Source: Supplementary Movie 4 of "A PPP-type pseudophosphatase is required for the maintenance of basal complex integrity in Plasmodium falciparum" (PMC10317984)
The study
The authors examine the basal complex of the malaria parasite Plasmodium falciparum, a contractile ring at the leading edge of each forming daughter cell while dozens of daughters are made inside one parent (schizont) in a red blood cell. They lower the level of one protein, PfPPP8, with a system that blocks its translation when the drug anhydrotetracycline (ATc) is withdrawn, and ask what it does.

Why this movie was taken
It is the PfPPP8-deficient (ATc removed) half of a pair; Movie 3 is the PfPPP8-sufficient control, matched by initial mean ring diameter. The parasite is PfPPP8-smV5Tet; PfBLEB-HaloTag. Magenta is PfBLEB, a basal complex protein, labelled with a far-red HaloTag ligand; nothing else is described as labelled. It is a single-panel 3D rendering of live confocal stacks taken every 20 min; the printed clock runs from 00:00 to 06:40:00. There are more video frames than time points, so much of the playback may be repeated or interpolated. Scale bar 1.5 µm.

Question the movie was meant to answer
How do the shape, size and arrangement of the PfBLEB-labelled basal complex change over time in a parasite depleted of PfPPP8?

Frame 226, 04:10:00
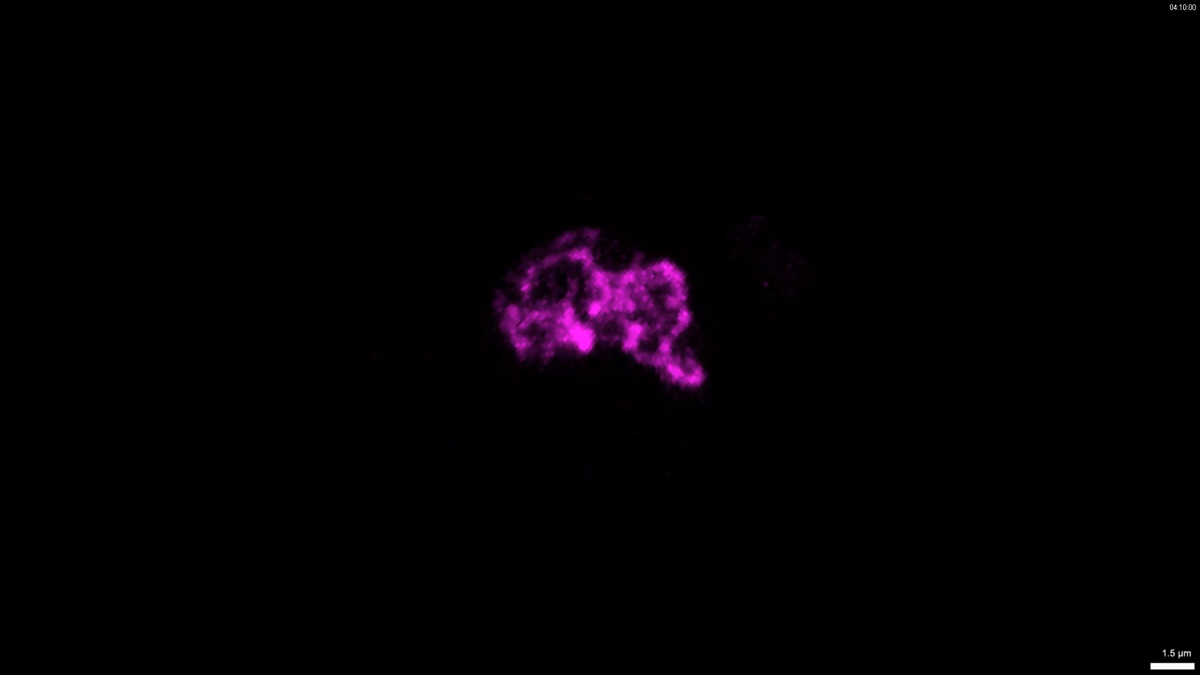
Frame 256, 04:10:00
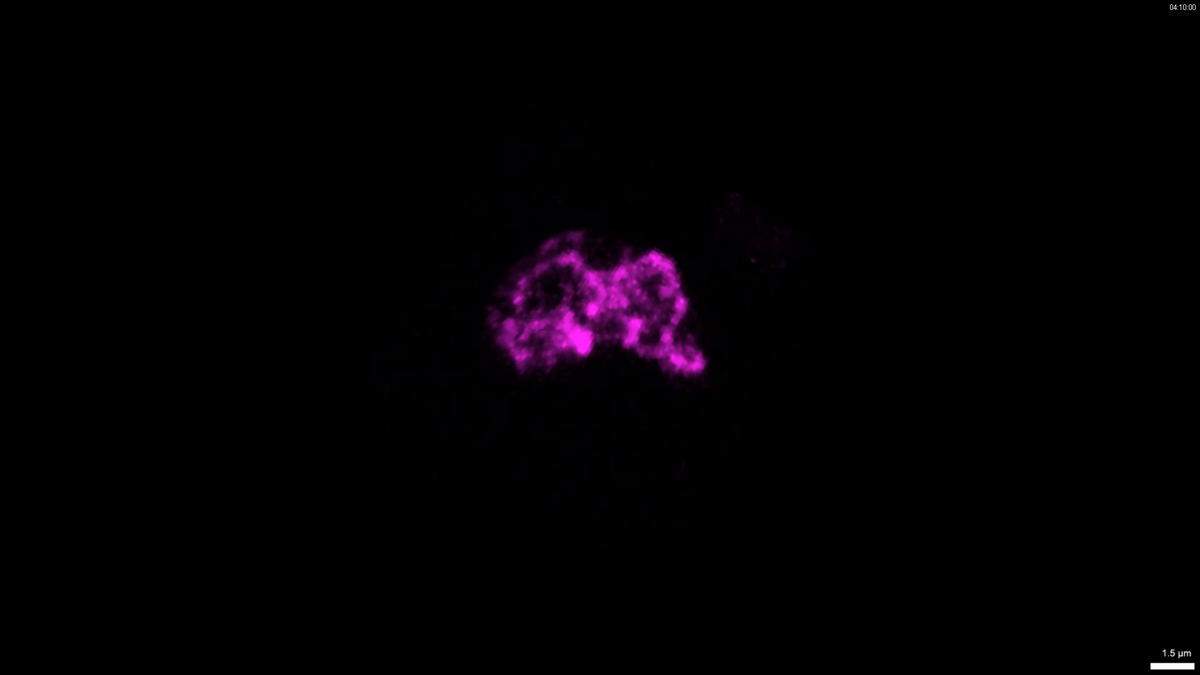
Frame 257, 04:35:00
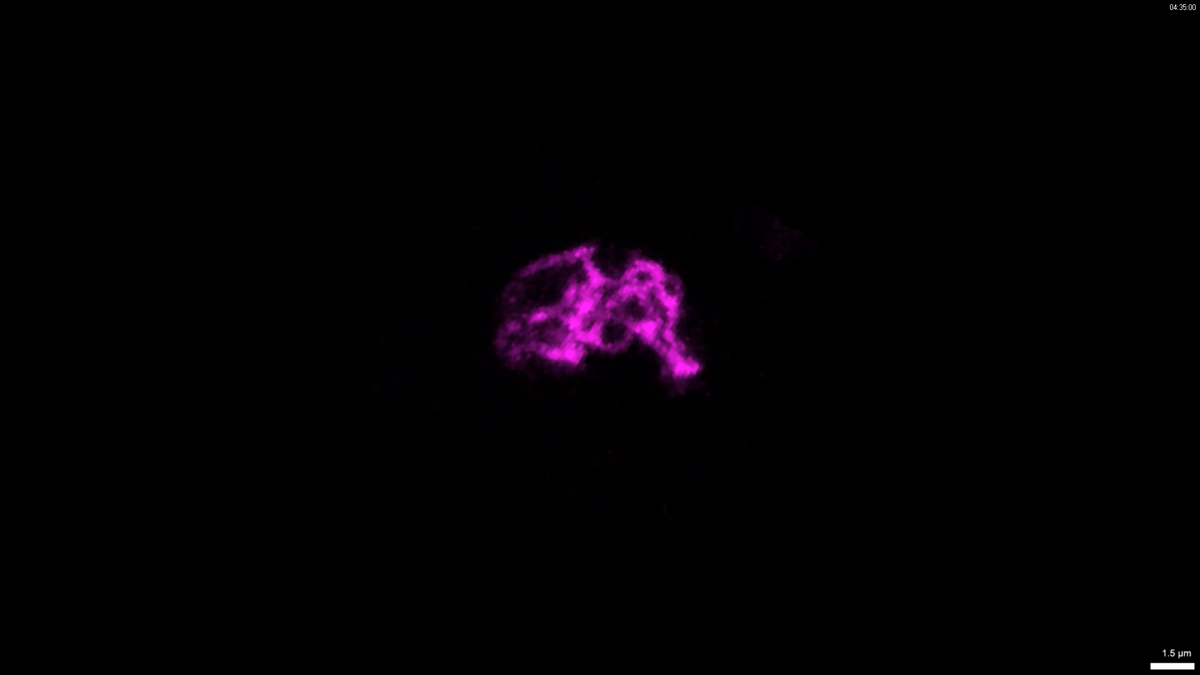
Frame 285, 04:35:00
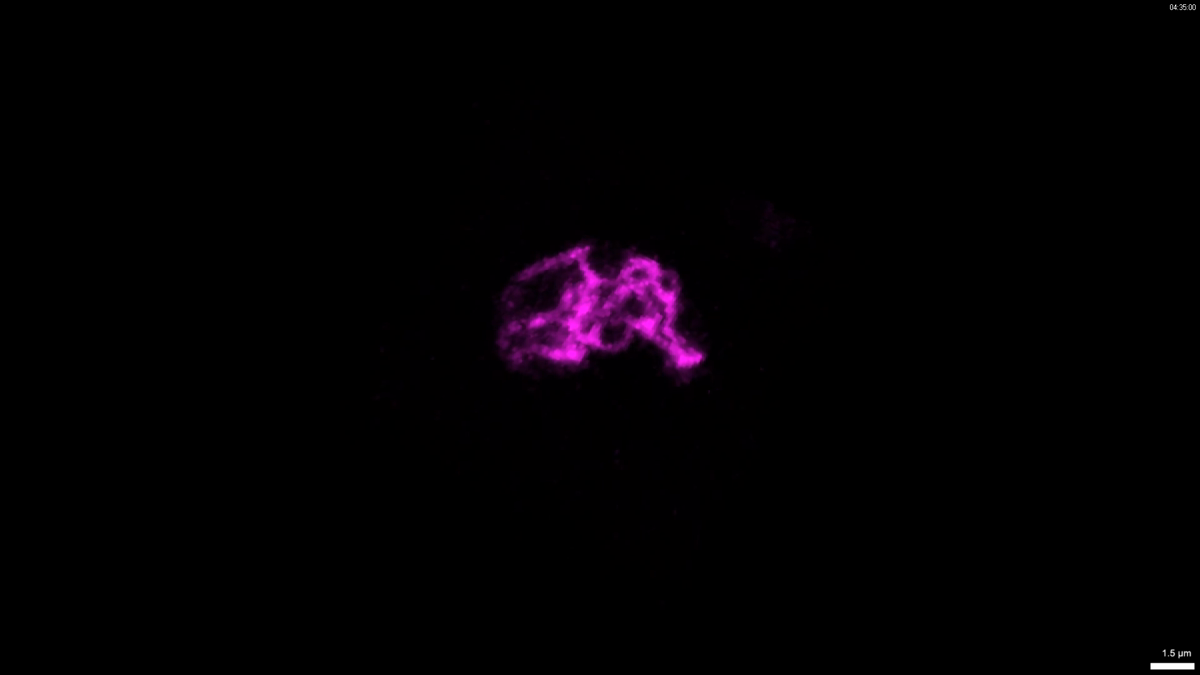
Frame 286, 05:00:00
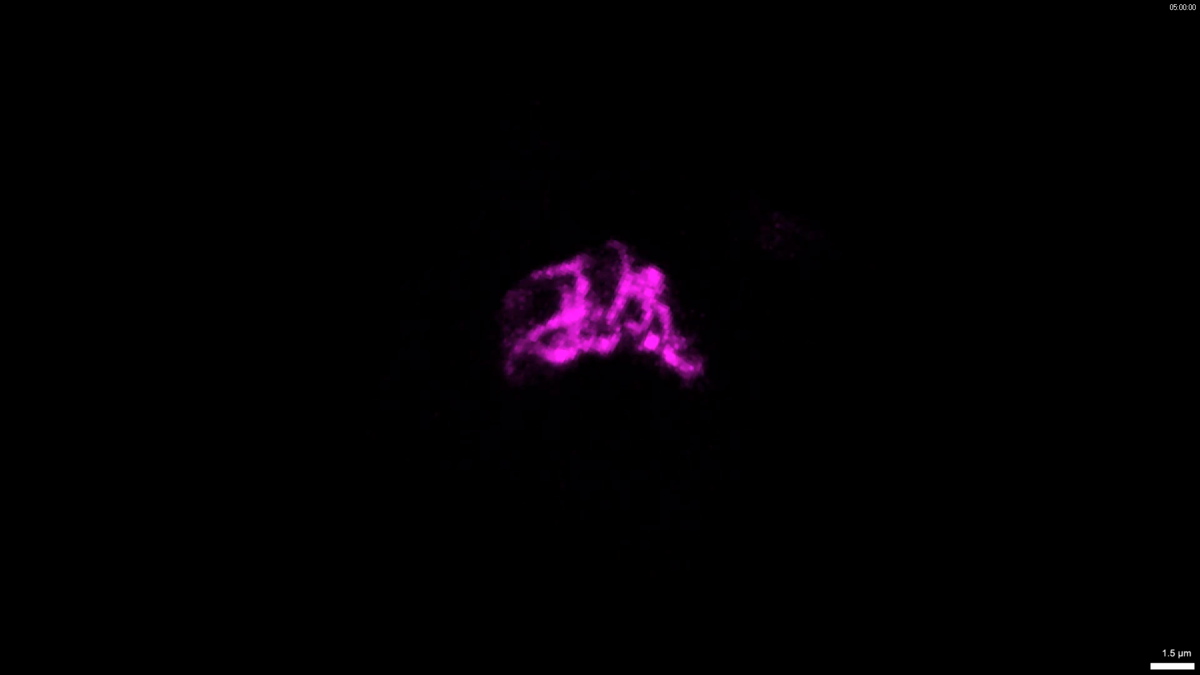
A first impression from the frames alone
A condensation phase occurs, but it compacts a shared network rather than individual rings. The labelled area falls from about 24.5 to 17 µm² between 4:10 and 5:25 with almost the same total signal, while openings disappear and thick strands appear. The notes report that the area also roughly halves in the PfPPP8-sufficient partner, but into separate foci. My inference is that contractile activity may still switch on without PfPPP8, and what fails is the geometry: tension acts along joined walls, so pulling gives bars and strands rather than closed rings. That would separate a role in ring integrity or spacing from a role in contraction itself.

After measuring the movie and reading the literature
Malaria division rings collapse together without PfPPP8
In one of two filmed malaria parasites short of the protein PfPPP8, the misshapen division rings drew together into a smaller, thicker web about as fast as normal rings close, but nothing in the movie shows whether contraction did this or the damaged structure and cell simply caved in.

First, what cannot be tested: nothing here measures force, the cell membrane, nuclei or true volume, and the one other PfPPP8-deficient movie does not show the dense compaction. The claim rests on 1 of 2 deficient cells.

The malaria parasite builds dozens of daughters at once, each behind a ring, the basal complex, that widens and then closes. The first reader saw the rings of a PfPPP8-depleted cell draw together and proposed that contraction still works but pulls on a joined web.

In that cell the drawing-together is real. Between printed 4:10 and 5:25 labelled area falls from 21.0 to 14.8 um2, the outline by 30%, both axes by about 18%, and the brightest area grows. A threshold-free area falls 31%, although a relative threshold gives only 13%. Midway the camera swings and then shows the back of the cell: 5:25 matches 5:00 mirrored (0.91 against 0.75). That does not create the shrinkage, which is clear before the swing and appears as a 9.6% step between adjacent oblique frames. Saturation makes the steady total signal weak evidence. Some large openings survive. The printed clock runs in 25-minute steps although stacks were taken every 20 minutes, so the event is probably at 3:20-4:20.

A control cell shrinks by a similar amount in three steps (-35%), about an hour earlier. The proposed contrast, one web against separate foci, is not shown by these projections, because a second control also appears as one piece. The second depleted cell loses 16% over four steps, with signal down 23% and bright area down. Fixed depleted cells at 48 hpi keep large rings, and one fixed PfBLEB image shows fragments spread over the whole cell.

The driver is unseen. Tension on broken, joined walls would fit, and late proteins still arrive. A web caving in, or a shrinking or dying cell, fits as well; the signal fails by 6:40. About 14% of PfPPP8 remains, so even retained contraction would not prove independence from it.

The source paper already names the outcome: its Figure 3 title says the complex 'collapses', and its plot shows the median depleted ring shrinking to 4:00 with a huge spread. It does not plot whole-network compaction. Breakage during expansion is known from Toxoplasma without BCC4, and stored tension is already proposed for Plasmodium.

I conclude that a damaged ring system collapsed in this cell, as the authors say; retained contractile force is possible but untested. Nuclear and membrane markers with true volumes in many cells, and BAPTA-AM on depleted cells, would decide it.

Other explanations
1. Contraction switches on normally without PfPPP8 and only geometry fails (first reader). For: similar size and rate of shrinkage to Movie 3; late motor still recruited. Against: about an hour later than control; 1 of 2 cells; partial knockdown; joined-versus-separate contrast not shown in projection; no tension readout. About 10%.
2. Parasite or host cell shrinks, sickens or dies and the network follows. For: whole outline shrinks on both axes with near-constant fill of the hull (0.60 to 0.64); rendered signal then fails by 6:40. Against: label still bright at 5:25. No marker to test it. About 25-30%, may coexist.
3. Camera or rendering artefact. For: view swings and flips; saturation 2% to 17%; fall is only 13% at a relative threshold. Against: shrinkage is present in the un-rotated views 226-300, in threshold-free area, and at the oblique step 331/332 beyond the rotation drift. About 5% as the whole explanation.
4. Bleaching or PfBLEB loss. For: explains the fall after 5:25, and may explain part of Movie 6 (sum -23%). Against, in Movie 4's window: bright area rises. About 5%.

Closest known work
Nearest: PMC10317984 (source; opened): same cell, reports collapse and variable rings that do not close. Left as new: only a measured whole-network shrinkage in 1 cell, matching a control's rate; its cause is untested.
PMC9360017 (Toxoplasma BCC4; passages opened): rings form, expand, fragment midway; rubber-band model. Same break-up; no shared multi-ring network.
PMC11175456 (P. falciparum MyoJ/SLACR/Cen2; passages opened): PfCen2 loss leaves large, variable rings with contraction not abolished; BAPTA-AM blocks later contraction; stored tension proposed for early contraction. Same split of initiation and completion; different protein.
PMC6522492 (PfCINCH; passages opened): aberrant rings, conjoined daughters; leaves open ring integrity versus pinching off, the same question; no live ring imaging in passages read.
PMC8089483 (review; passages opened): whether the centrin or myosin force hypotheses apply to Plasmodium is unknown.

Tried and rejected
Largest-connected-piece test for 'shared' versus 'individual': fails, since sufficient Movie 5 is also one piece. Hole counts: too noisy (2, 7, 1, 1). Areas from frames 305-360: camera effects, except the matched step 331/332. Rendered sum as protein amount: rejected for saturation. Camera flip as the sole cause: rejected. Movie 6's late rise in area goes with softer, apparently tilted views, so not read as re-expansion. Movie 5's fall coincides with a view change and saturation, so its rate is not used. Against my reading and kept in: the 13% fall at a relative threshold, Movie 6, the fixed 48 hpi cells, Suppl. Fig. 4b.

